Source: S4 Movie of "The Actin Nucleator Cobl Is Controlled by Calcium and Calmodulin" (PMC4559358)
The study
The authors work on Cobl, a protein that nucleates actin filaments, and on the calcium sensor calmodulin, in developing rat hippocampal neurons in culture. They use live imaging, calmodulin inhibitors and Cobl mutants.

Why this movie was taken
It films one primary hippocampal neuron before and after the calmodulin inhibitor CGS9343B (10 µM, in DMSO) is added to the same cell. The neuron was transfected at day 6 in culture and imaged at day 7. Green is GFP-tagged Cobl; red is PM-mCherry, a membrane-targeted mCherry that outlines the shape of the cell; overlap looks yellow. Single merged view from spinning-disc 3-D time-lapse (z-stacks). The printed clock runs from 0:00 to 18:01 min:s, 179 frames, so about 6 s apart on average. The inhibitor is added at 11:20 min:s, a point marked by one frame showing the red signal only. That frame is a marker, not a biological event. Scale bar 2 µm. No solvent-only control is shown in this movie.

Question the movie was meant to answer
How do the shape of the neuron and the distribution of Cobl behave over time, before and after the inhibitor is added?

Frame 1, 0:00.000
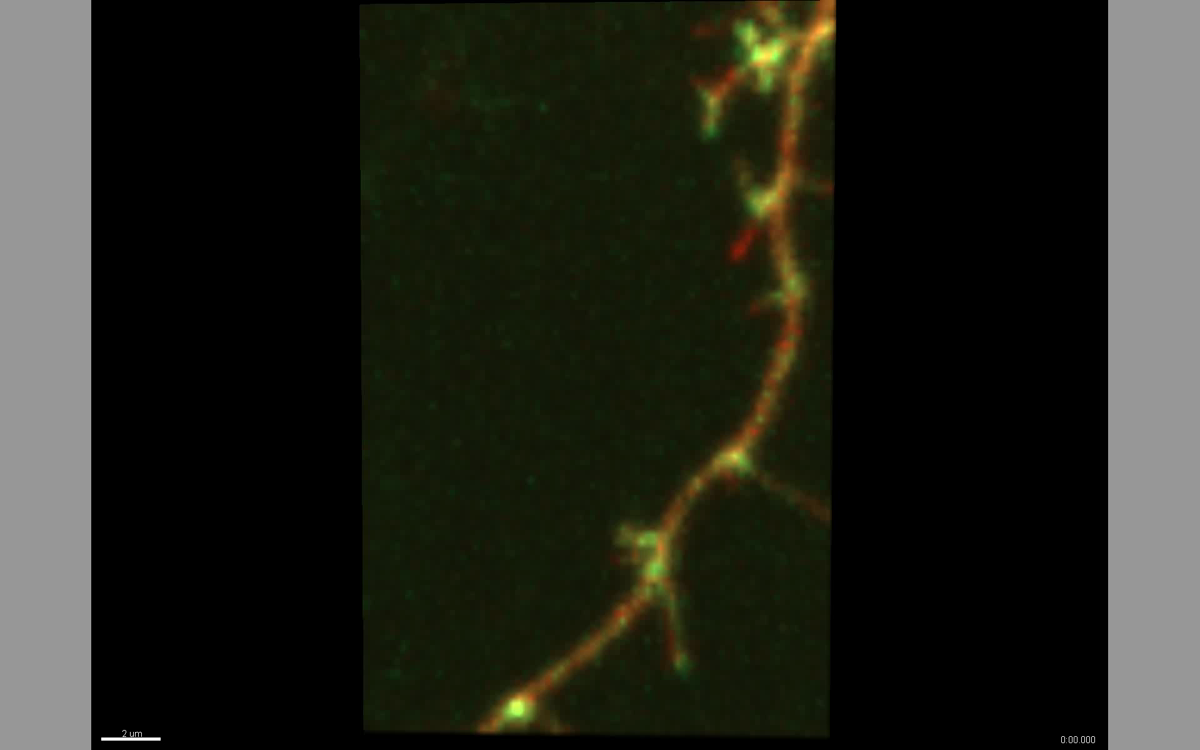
A young hippocampal neuron builds its dendritic arbor by pushing out thin, actin-filled protrusions; most are withdrawn, while a few are stabilised, probably as microtubules enter, and become branches. Cobl can supply new filaments for this: its WH2 domains gather actin monomers into a nucleus from which a filament grows. Calmodulin senses local calcium rises and can bind target proteins when loaded, so it could tell Cobl where or when to act. Blocking calmodulin with CGS9343B in this same cell will test whether protrusion behaviour and Cobl placement depend on it, though the drug also affects other calmodulin targets.

Before treatment, the neurite, probably a dendrite, carries several short protrusions and thin side processes; the longest, at the middle node, runs more than 3 µm and leaves the imaged field. Cobl is present along the shaft but concentrates in discrete patches, many where protrusions leave the shaft and some within the protrusions or at their tips. At least one stubby protrusion shows PM-mCherry with almost no Cobl, so the protein does not simply follow the membrane. The patches may mark sites of actin assembly, but actin itself is unlabelled, and thicker cytoplasm at nodes could add to the GFP signal. A single frame cannot show which protrusions are growing or retracting.

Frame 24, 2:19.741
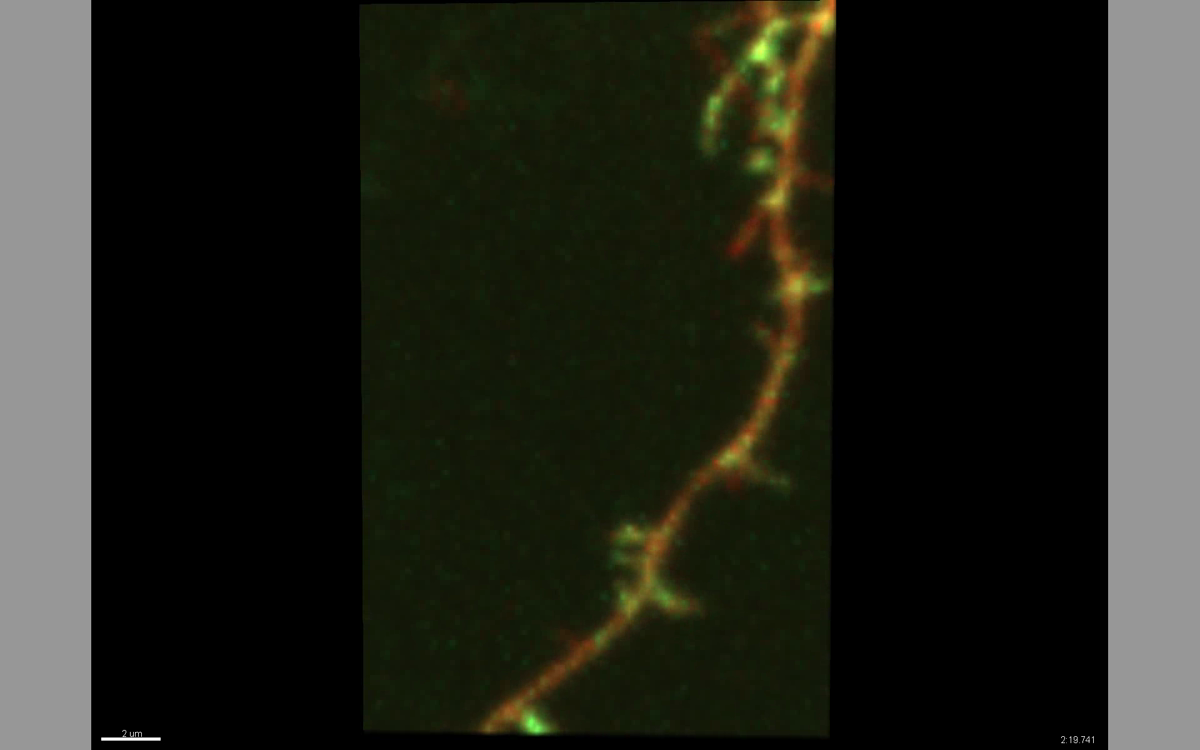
The untreated neuron is remodelling its side protrusions within tens of seconds while the shaft keeps its course, as expected if short-lived actin drives them and microtubules hold the shaft. The long process at the middle node bends by about 0:49, then shortens from over 3 µm to about 1.5 µm. The bend suggests its tip lost its grip before withdrawing. At the lower node, the long process lengthens slightly and curves, then loses roughly 1.5 µm almost at once, between 1:43 and 1:49, and the remaining stub points another way. That is faster than rearward actin flow usually runs, so the outer part probably buckled or recoiled after its tip let go, rather than shrinking filament by filament. Elsewhere, a short protrusion appears and shrinks again.

Cobl is equally mobile. Its patch at the middle node is strong around 0:49 and then fades, while the lowest patch moves off the shaft into a side protrusion. The Cobl-poor stub barely changes, whereas its Cobl-rich neighbours keep reshaping. That fits Cobl supporting active protrusions, but is only a correlation. This turnover is the pre-drug baseline.

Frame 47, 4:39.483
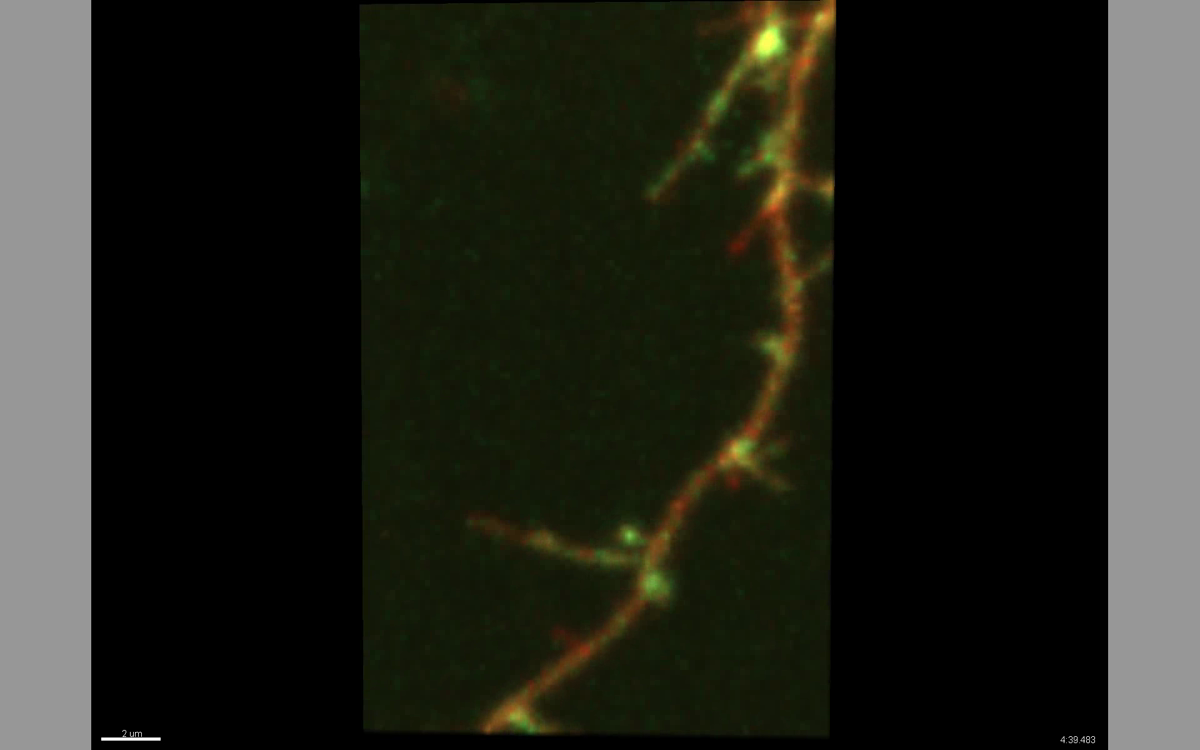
The untreated neuron is now extending protrusions from Cobl-rich sites as well as withdrawing others. At the lower node, a Cobl-positive stub of about 1 µm lengthens to roughly 5 µm by 3:50, then slows and reaches about 6 µm. Its outer end carries PM-mCherry but little Cobl, while Cobl is stronger nearer the shaft. Cobl may therefore help start filaments near the base while other factors, probably formins or Ena/VASP, drive elongation at the tip; a very thin tip also holds little cytoplasm and so less GFP. The protrusion opposite shrinks to a Cobl-rich knob, and the lowest node sends out a Cobl-rich protrusion around 2:56 that is withdrawn by about 4:20, so Cobl enrichment alone does not keep a protrusion extended.

At the middle node, Cobl is strong by about 3:56, some 25 s before a second fine process appears at about 4:21. In other hippocampal neurons, Cobl likewise peaks 25 to 40 s before a branch starts (PMC8282341). The upper process also lengthens, mainly from about 3:06 to 3:50, and Cobl becomes intense at its base only afterwards, so the order varies between sites. The Cobl-poor stub remains nearly static.

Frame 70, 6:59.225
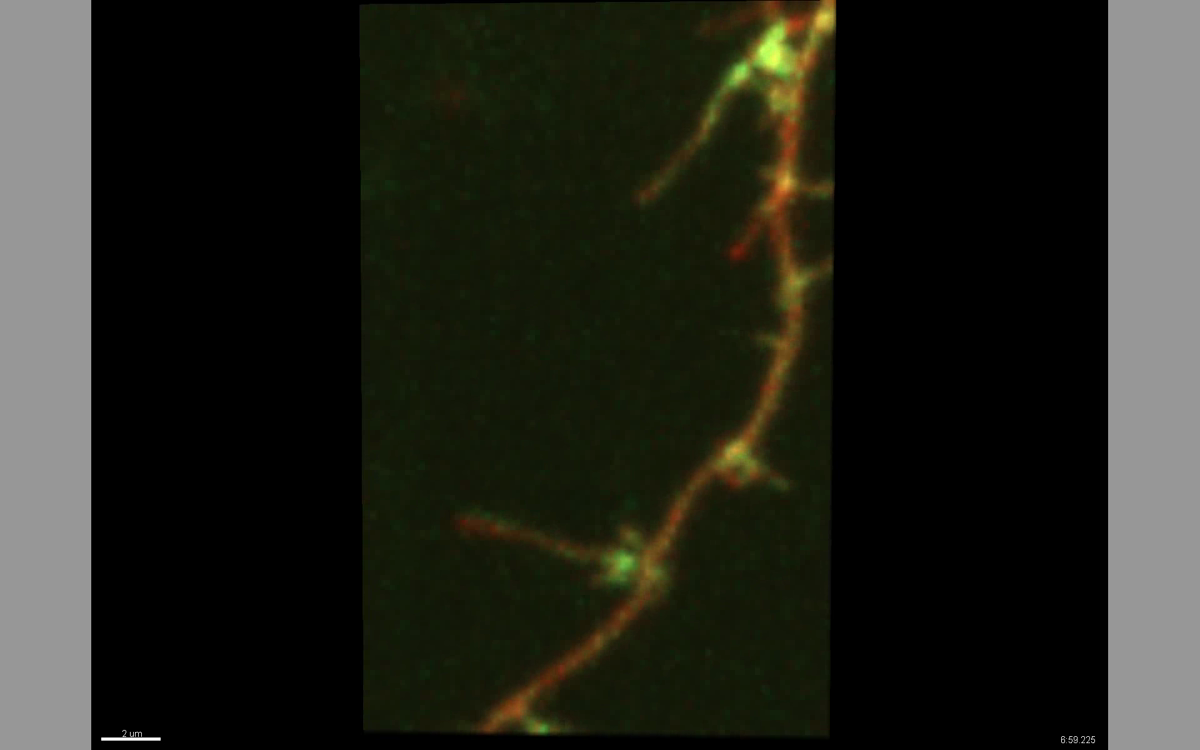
The untreated neuron reuses an existing protrusion instead of discarding it. The upper process shortens by about 2 µm, mostly by 5:03, pauses until about 5:52, then regrows to its former length of over 6 µm by 6:59. Cobl fills the shortened process almost to its tip, with a bright patch inside around 5:28, while the regrown end carries PM-mCherry but little Cobl. Retained Cobl might seed filaments for regrowth, although compressed cytoplasm could also raise the GFP signal.

The lower long process holds its length while Cobl fades along its middle and collects near its base, strongest at 6:59, among several short, fine projections. Together these support the earlier idea of Cobl acting mainly near bases, with other factors driving tip elongation.

Cobl-rich protrusions near the upper stub and the second middle-node process withdraw. The Cobl-poor stub persists, but a smaller Cobl-poor bud on the lower shaft vanishes by 5:28, so low Cobl does not guarantee stability.

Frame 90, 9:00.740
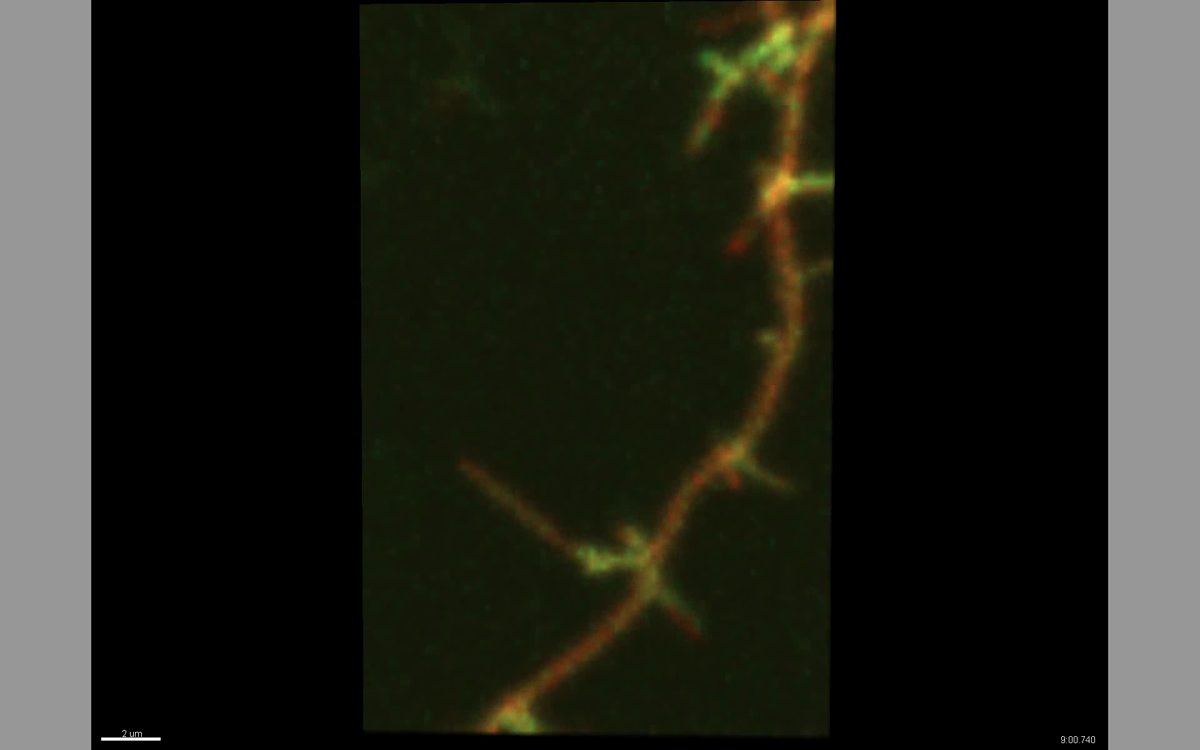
The untreated neuron keeps rebuilding its protrusions from a few recurring sites. At the lower node, the long process swings its outer part within about 12 s of 6:59 and lengthens from about 6.5 µm to more than 8 µm by 7:47, then loses over 1 µm by 9:00. Cobl is strong at its base at 6:59 and weakens by 7:41 as it grows, as if Cobl or the filaments it seeded were drawn into the process, though simple dispersal is also possible. By 9:00 Cobl collects at the bend, perhaps where filament bundles meet.

A new process then emerges on the opposite side of the shaft. It is clear by about 8:24, reaches about 3 µm by 8:42 and loses roughly 1 µm by 9:00. Cobl lies mainly toward its base and little reaches the tip, again fitting early filament supply near the shaft.

The upper process loses about 2 µm between 7:17 and 7:41 and does not regrow, while a short, Cobl-rich side projection forms nearer its base by 9:00. At the node beside the Cobl-poor stub, Cobl peaks at 8:18, then brightens in the opposite process by 9:00. Cobl may have moved outward or been newly recruited there. The stub itself persists.

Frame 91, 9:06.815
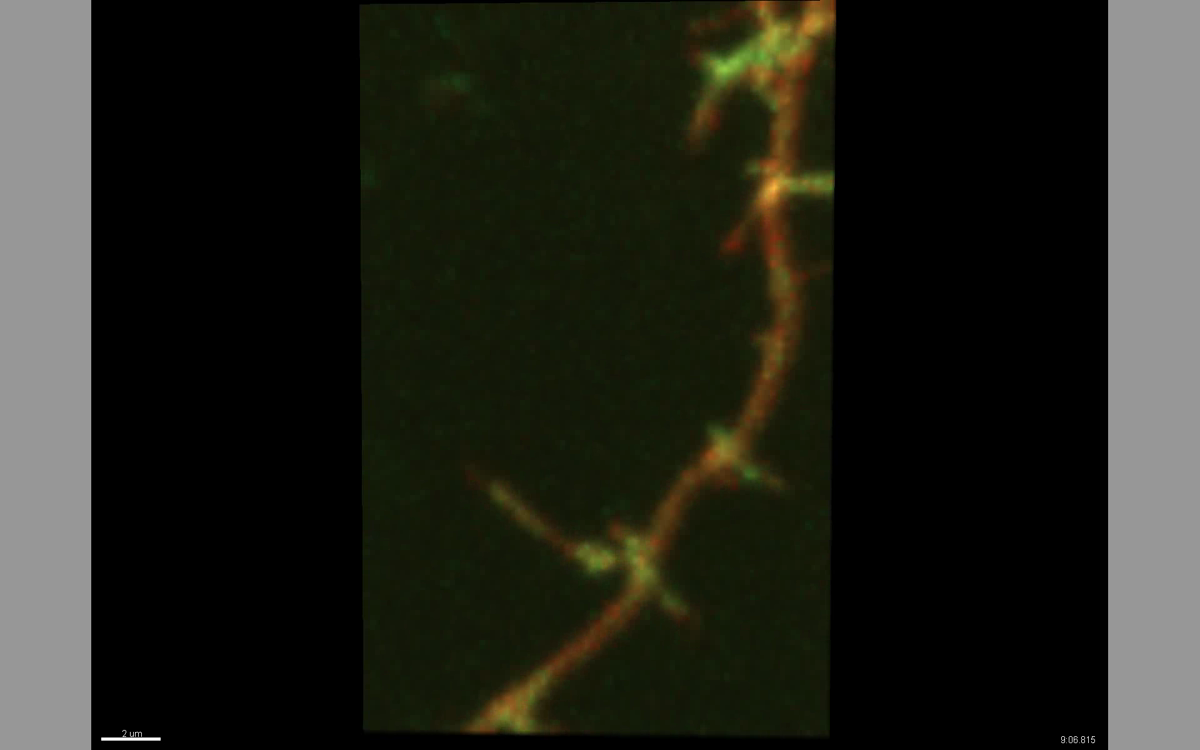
The untreated neuron shows changes at many sites at once: some protrusions start while others shorten. At the middle node, Cobl brightens on the side of the shaft opposite the fine process and fills a bud of roughly 0.5 µm that was at most a faint haze at 9:00. A smaller Cobl-positive nub also appears at the node beside the Cobl-poor stub, and a small Cobl patch forms within the fine middle-node process. Cobl present this early fits a role in supplying the first filaments. One time point cannot show whether either bud will last or whether Cobl preceded the membrane.

At the same moment the longer lower-node process is about 1 µm shorter, with only a faint trace left of its former end. The upper process also shortens, and a fine process on the shaft below the stub fades. The Cobl-positive bud higher on the shaft weakens; the stub persists. The whole neurite also moves by about 0.3 µm, and this is the largest single step before treatment, so a refocus or an uncounted pause may have packed more change into one frame. Speeds should not be read from this step.

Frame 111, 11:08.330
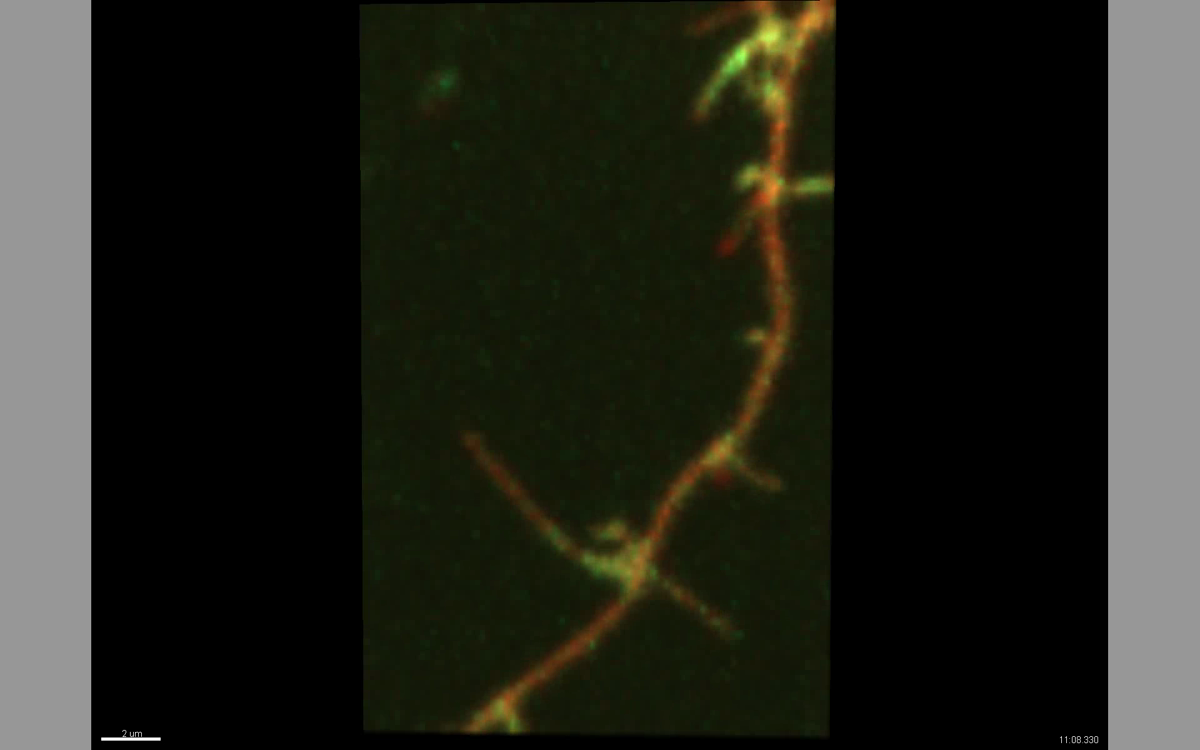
The untreated neuron keeps testing and reusing the same sites, with the inhibitor still about 12 s away. The two buds seen at 9:06 were tentative: the middle-node bud is withdrawn by about 10:07, while the nub beside the Cobl-poor stub fades, then re-forms by 10:50 as a Cobl-rich projection of about 1 µm. Early Cobl therefore does not commit a site to growth.

At the lower node, the long process shortens to about 5.5 µm by 9:18, then regrows by about 2 µm by 10:50. The Cobl-rich knob near its base disperses between about 9:43 and 9:55. Meanwhile Cobl collects at a second spot, about 3.5 µm out, by 9:25; the process kinks there and puts out a tiny Cobl-positive twig by 9:55. The kink then smooths out from about 10:25, probably because tension or filament bundling pulled the process straight, and Cobl ends up near the base. Cobl can thus mark a site within a protrusion as well as on the shaft. The opposite process shrinks to a knobbed stub, then lengthens to nearly 4 µm, mostly after 10:25.

Cobl fills the fine middle-node process until about 10:13, then fades while its length holds, so persistence does not require sustained enrichment.

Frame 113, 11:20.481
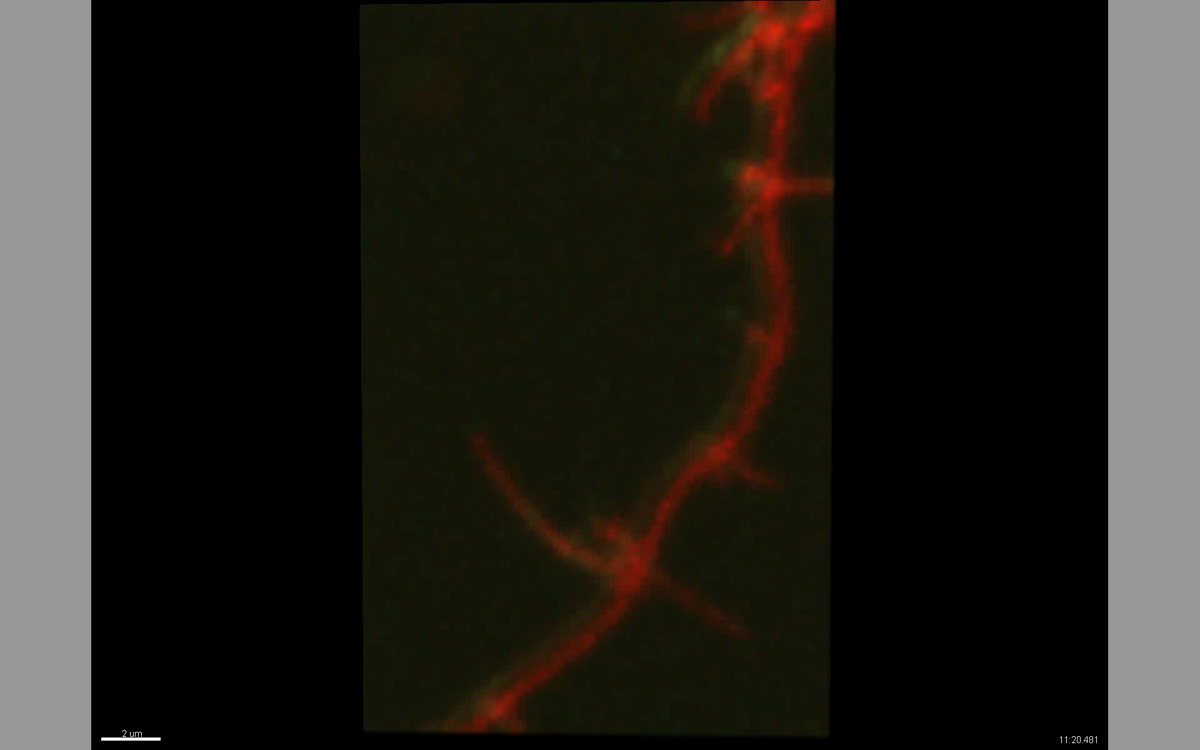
The neuron enters the inhibitor phase with its arbor essentially intact, and nothing here can yet be read as a drug response. CGS9343B is only now being added and must still cross the membrane and engage calmodulin. The apparent loss of Cobl, beginning at 11:14, belongs to the membrane-only marker, so Cobl placement cannot be judged here.

PM-mCherry shows that the shaft, the Cobl-poor stub, the fine middle-node process and both lower-node processes persist. The longer lower-node process only bows slightly, within its earlier range of bending.

The baseline to compare against is steady turnover: protrusions repeatedly grow and collapse at the same nodes within tens of seconds, while Cobl patches come and go. If calmodulin controls where or when Cobl acts, that cycling of Cobl, new protrusion formation, or both should change over the coming minutes. Without a solvent control, disturbance from the addition itself, or DMSO, remains an alternative explanation for any change.

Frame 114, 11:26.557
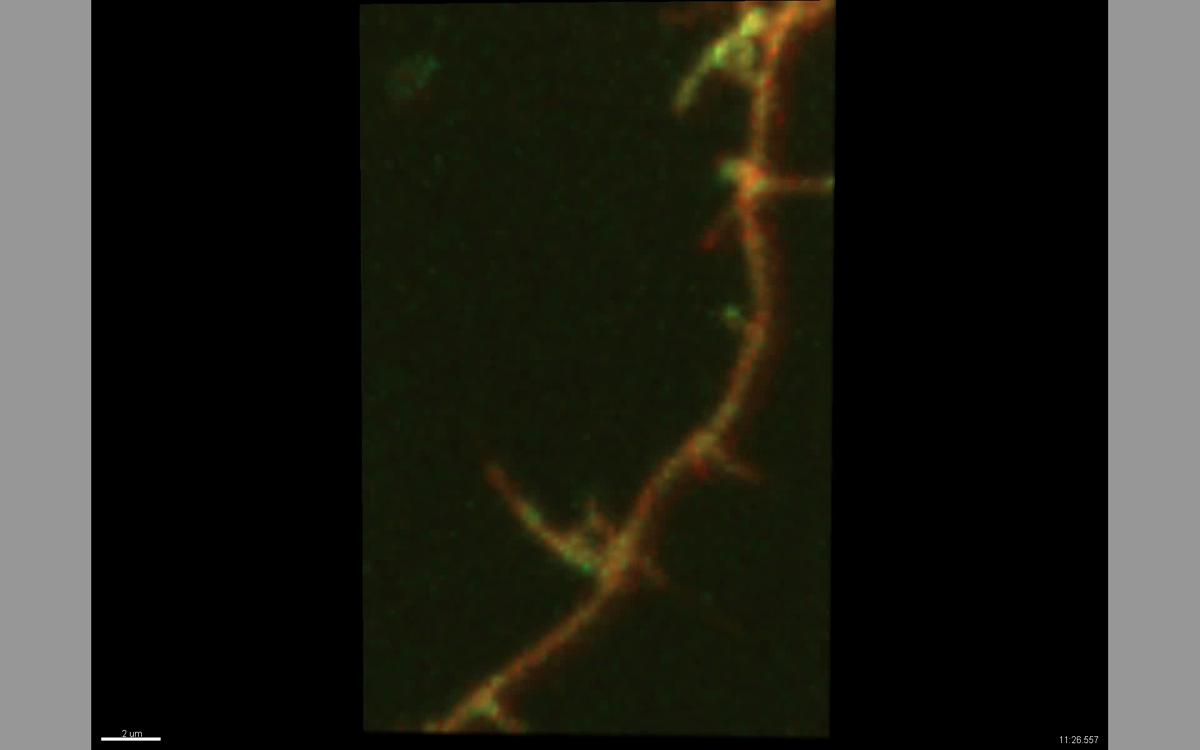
The neuron still holds Cobl at its familiar sites in the first frame after the inhibitor was added, so calmodulin block has not yet visibly dispersed it. The returning GFP-Cobl signal only marks the end of the membrane-only frame. Cobl is strong near the base of the longer lower-node process, at the node beside the Cobl-poor stub, in a small bud on the shaft between these nodes, and through most of the upper process. The stub itself persists with little Cobl. The process on the shaft opposite the stub is an exception: it was Cobl-rich at 11:08 and now shows mainly PM-mCherry, although its length within the field holds.

Both lower-node processes are shorter, the longer one by roughly 1.5 µm and its partner by more than 2 µm; the partner's faint outer trace is probably carried over from the previous frame. Losing this much at two places in a nominal 6 s is too fast for ordinary filament disassembly. The neurite also shifts by about 0.6 µm in this step, so fluid added to the dish may have jolted the protrusions, or the clock may not count a pause for the addition. A drug effect cannot be separated from this disturbance.

